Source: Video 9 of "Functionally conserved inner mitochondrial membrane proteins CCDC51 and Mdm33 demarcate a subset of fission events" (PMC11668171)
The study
The authors examine CCDC51, a human protein of the inner mitochondrial membrane, and the yeast protein Mdm33, and ask what they do in mitochondrial shape and dynamics. They deplete or overexpress CCDC51 in human cell lines and film tagged proteins in living cells.

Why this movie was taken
It is part of the live imaging of where tagged CCDC51 sits on mitochondria relative to Drp1, the dynamin-family protein that is recruited to the outer membrane and divides mitochondria. A living U2OS cell (human osteosarcoma line), transfected and imaged at 37°C, expresses GFP-CCDC51 (green), mCherry-Drp1 (magenta) and mito-TagBFP, a marker of the mitochondrial matrix (blue). Cells were chosen for low GFP-CCDC51 signal and tubular mitochondria. One merged panel shows a small region in a single confocal plane. The printed clock runs from 0 to 58 s over 25 frames, about 2.4 s per frame on average; the methods state imaging at about 1 s intervals, so the exact frame spacing is unsure. Scale bar 2 µm.

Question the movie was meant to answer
How are CCDC51 and Drp1 distributed along the mitochondria relative to each other over time, and how does this relate to any change in the mitochondria?

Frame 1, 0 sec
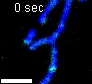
The mitochondria in this U2OS cell form a network whose shape depends on fusion, division and motility. In division, ER and actin typically help narrow a tubule, and cytosolic Drp1 assembles on the outer membrane and constricts it using GTP. The inner membrane and matrix must divide too, and how that is coordinated from inside is less clear. CCDC51 sits in the inner membrane, so Drp1 cannot touch it directly across the intact outer membrane. The movie asks whether the two nevertheless gather at the same sites, and whether the tubule then changes there.

At the start, the matrix marker shows a tubule continuous through a three-way junction, with a side arm and a long lower branch. A separate tubule end and a short mitochondrion lie nearby; they may be products of earlier division, or connected outside this single plane. GFP-CCDC51 is uneven: faint along the tubules, concentrated in a bright focus on the lower branch and a smaller one at an end of the short mitochondrion. mCherry-Drp1 is sparse, with a small punctum on the tubule above the junction and none evident at the bright CCDC51 focus. Matrix signal continues through both sites, so neither shows division yet.

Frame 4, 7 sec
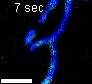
CCDC51 is redistributing along the inner membrane within seconds while the tubules stay intact. The bright focus on the lower branch is no longer dominant by 2 s, and the strongest concentration sits about 1 µm further down the branch from 2 to 7 s, although weaker CCDC51 remains along the original stretch. One assembly may have slid along the membrane, or one may have weakened as another formed or came into focus; the sampling cannot separate these. The focus on the short mitochondrion fades at 2 s and a patch is back at that end at 4 s, where the side arm's tip lies close by, while weaker patches appear on the side arm and below the junction. With expression this low, some of these are probably noise.

Drp1 does not settle at the CCDC51-rich sites. The punctum above the junction noted at 0 s is gone by 2 s, so it was transient at most, and the tubule there remains unbroken. A faint Drp1 spot lies at the separate tubule's tip at 4 and 7 s. The matrix still runs through the junction and lower branch, so CCDC51 enrichment has weakened at the original focus without division.

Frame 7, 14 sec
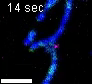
Drp1 has now gathered at the three-way junction, the first strong sign that division machinery may be assembling there. A trace appears beside the junction at 12 s, and by 14 s a bright punctum sits against the outer edge of the lower branch's root. Such growth within one or two frames suggests rapid recruitment of Drp1 oligomers, though a punctum moving into the focal plane would look similar.

The mitochondrion changed at this site before Drp1 became bright, but by spreading rather than thinning. The root was already about 30% dimmer than the rest of the branch at 0 s and is no weaker relative to it now. From 12 s its matrix fans out on the side away from Drp1, roughly doubling in width from 0.4 to nearly 0.8 µm by 14 s. Local swelling, or a fold or short tubule tilting into the plane, would fit. Weak CCDC51 overlaps the fan, while stronger CCDC51 builds further down the branch from 9 s without comparable Drp1. The matrix remains continuous, so this is recruitment without division; in other U2OS cells too, a mature Drp1 oligomer need not lead to fission (PMC4755738).

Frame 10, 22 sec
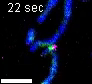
CCDC51 has now concentrated beside the persistent Drp1 assembly, and the matrix link at the branch root weakens in the same frame. Drp1 stays at the junction from 14 to 22 s and is brighter by 17 s, so unlike the earlier punctum it is a sustained assembly. Through 19 s CCDC51 is only patchy or diffuse here, centred about 0.5 µm from Drp1, and the weakest point between bend and branch still holds about 60% of the tubule's matrix signal. At 22 s CCDC51 forms a bright focus about 0.25 µm from Drp1, Drp1 has moved inward from the flank, and the link has fallen to about 30%. The likely reading is that Drp1 engaged the neck about 8 s after arriving and the inner membrane narrowed as CCDC51 gathered; which came first lies within one frame. Drp1's overlay hides any matrix directly beneath it.

The fan of matrix has resolved into a short side projection, suggesting remodelling. Farther down the branch, CCDC51 that was already enriched at 14 s grows as bright as the root focus by 19 s, then weakens by 22 s without Drp1 or a break, so CCDC51 enrichment alone does not predict division.

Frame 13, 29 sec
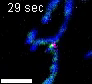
CCDC51 and Drp1 are now held together at the branch root, a pairing that lasts about 7 s. From 22 to 29 s the CCDC51 focus stays about 0.2 µm from Drp1 with a small overlap, even as Drp1 falls to about a third at 26 s and largely recovers by 29 s. Sustained CCDC51 is not unique to this site, since the mid-branch enrichment earlier lasted about 10 s without Drp1. What distinguishes the root is that its CCDC51 sits where there is little matrix, which fits retention by a narrowed stretch of inner membrane, although low signal and focus could explain some of the flicker.

The matrix link stays at about a quarter of the tubule's signal through 24–29 s, apart from anything hidden under Drp1, while the main tubule and side arm stay joined as one smooth bend. The constriction, if that is what this is, is therefore confined to the lower branch's root and held rather than flickering. The branch has not moved away, so division is not established. The side projection shortens steadily toward the root, as if its matrix were being drawn back into the branch. Farther down the branch, a CCDC51 focus at 26 s fades by 29 s without Drp1 or a break.

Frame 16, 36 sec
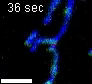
The Drp1–CCDC51 assembly peaks and then comes apart, and the matrix link at the branch root returns as it does, which fits a constriction that relaxed better than a finished cut. Overlap is strongest at 31 s, when the centres of the two signals are only about 0.1 µm apart. By 34 s Drp1 is a compact punctum on the junction side of the gap, with CCDC51 stretched beside it along the side arm's lower edge. At 36 s only a Drp1 remnant is left and CCDC51 has dropped to a diffuse patch no brighter than those elsewhere, so both are lost within the same frame or two. In that frame the matrix link recovers from about 30% to 65% of the tubule's signal, close to its level at the start.

Drp1 is known to disassemble after GTP hydrolysis, whether or not the tubule divides. Matrix constrictions that reverse are also known in other cells and do not need active Drp1 (PMC5472732). Rapid re-fusion, closely apposed ends, or matrix unmasked as Drp1 left could look the same. The side projection has now shortened into a blunt top on the branch. CCDC51 patches on the lower branch and main tubule again appear without Drp1 or a break.

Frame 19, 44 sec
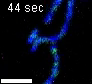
The junction's Drp1 assembly has dispersed without a clear cut, and the branch is rejoined or closely apposed to the network. At 39 s, with only traces of Drp1 left, matrix signal runs from the junction into the branch, and through 41 s the link holds about 60% of the tubule's signal, as it did before Drp1 arrived. This supports a surviving bridge over a completed division during the Drp1 phase, although rapid re-fusion or the root tilting back into the plane could look the same. By 44 s the link has slipped to about 45%, a first sign that it may be weakening again, and the branch has not retracted.

The strong CCDC51 focus does not persist after Drp1. What remains along the side arm's lower edge at 39–41 s is about as bright as patches on other stretches of tubule, so it cannot be assigned to this site with confidence. At 44 s a focus near the top of the branch, about 0.4 µm from the root, is the brightest CCDC51 in view, but it is a single frame. Whether CCDC51 crossed the bridge or separate pools changed is unresolved. A brighter focus farther down the branch at 39 s again has no Drp1 or break.

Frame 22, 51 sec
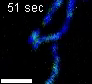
The branch root narrows a second time, although no Drp1 has reassembled there. At 46–49 s the matrix link to the smooth bend of main tubule and side arm falls below a quarter of the tubule's signal, as low as during the Drp1 phase but now with no Drp1 overlay to hide a bridge. By 51 s it has partly refilled, to about 45%. Late loss of a weakened neck, an inner-membrane constriction that needs no visible Drp1, or a small tilt out of the plane would each fit. The bend has shifted about 0.2 µm away, but the branch top has not recoiled. In a companion movie of the same study, where division is clear, the ends moved about 1 µm apart within roughly 10 s, so nothing comparable has happened here.

CCDC51 on the junction side of the gap is weak at 46 s, forms a focus at 49 s, and is diffuse along the side arm by 51 s. That focus lasts one frame and is matched by patches elsewhere, so renewed gathering at this site is only suggested. Other patches, including where the side arm meets the short mitochondrion, again form without Drp1 or a break.

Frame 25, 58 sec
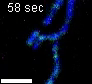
The branch root ends the movie as a possible but unproven division site. The matrix link is again near a quarter of the tubule's signal at 53 s, then rises to about 40% at 56–58 s, when dim signal nearly reaches the bend. The gap between bend and branch top has not widened, so the suggestion of a break is not strengthened. Separated ends held close together, perhaps by surrounding ER or cytoskeleton, or a very thin surviving bridge would both fit.

No sustained Drp1 assembly returns. CCDC51 forms a streak along the side arm's lower edge at 53 s and a focus in the upper branch at 56–58 s, but that focus lies 0.8–1 µm from the gap and is no stronger than patches elsewhere. The short mitochondrion's outline changes mainly because the side arm's end lies along it; a seam between the two remains visible, so they look apposed rather than fused.

Overall, CCDC51 paired with Drp1 at the one site where matrix continuity weakened, yet many CCDC51 foci formed elsewhere without Drp1 or a break, and the second narrowing had no sustained CCDC51 or Drp1. This links CCDC51 to a remodelling site but cannot show that it drives division.

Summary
Mitochondrial tubules are divided when Drp1 assembles on the outer membrane and constricts them, while the inner membrane, which carries CCDC51, must also be remodelled. At 0 s the matrix was continuous through a three-way junction, CCDC51 was concentrated well down the lower branch, and Drp1 was nearly absent. CCDC51 foci then came and went along intact tubules. From 12 s the matrix fanned out at the branch root without weakening; by 14 s Drp1 had gathered on the opposite flank, and it remained for about 20 s. At 22 s CCDC51 formed a bright focus beside it, and the matrix link there fell from about 60% to 30% of the tubule's signal. The pair and the weak link lasted together until 34 s, overlapping most at 31 s. At 36 s both proteins were largely gone and the link was back near 60%. A second narrowing, without Drp1, was deepest at 46–49 s and again at 53 s, then partly refilled by 58 s, and the ends never moved apart. The first episode looks like a constriction that relaxed; division at the second is possible, not proven.

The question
The movie answers this partly. CCDC51 is distributed in changing patches along the inner membrane, whereas Drp1 formed one sustained assembly, at the branch root. The two were adjacent, 0.1–0.25 µm apart with partial overlap, from 22 to 34 s (clear at 29 s), and the matrix was weak at that same site and time. CCDC51's strong enrichment followed Drp1's arrival (14 s) by about 8 s, coincided with the matrix weakening, and ended with Drp1 (36 s). Later CCDC51 near the root was brief or no stronger than elsewhere. CCDC51 foci elsewhere, as at 0 s and in the mid-branch from 9 to 19 s, led to no break, so enrichment alone does not predict division. One event in one plane, with Drp1's overlay hiding matrix beneath it, cannot show that CCDC51 causes constriction or that division finished.

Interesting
1. The matrix spread to twice its width at the branch root from 12 to 14 s, when Drp1 was only starting to appear, and a side projection about 0.7 µm long then shortened into the branch by 34–36 s. Swelling, a folded tubule or tilt could explain it. Confidence is high for the spread and low for the cause. Fast volumetric imaging with ER, actin and outer-membrane markers would test it.

2. The root narrowed twice, first with Drp1 and CCDC51 and then, from 46 s, without a sustained assembly of either. Constriction of the inner compartment without active Drp1 is known in other cells (PMC5472732), but a weakened neck or loss of focus would also fit. Confidence is moderate for the two dips and low for the cause. An outer-membrane marker, and photoactivated matrix GFP on one side, would show whether the neck was open at 39–41 s.

3. The side arm's end lies close to the short mitochondrion from 0 s and runs along it by 34 s, with a seam between them still visible at 58 s. This could be tethering or simple crossing, and fusion is not shown. Confidence is high for apposition and low for fusion. Photoactivated matrix GFP in one partner would reveal content mixing.

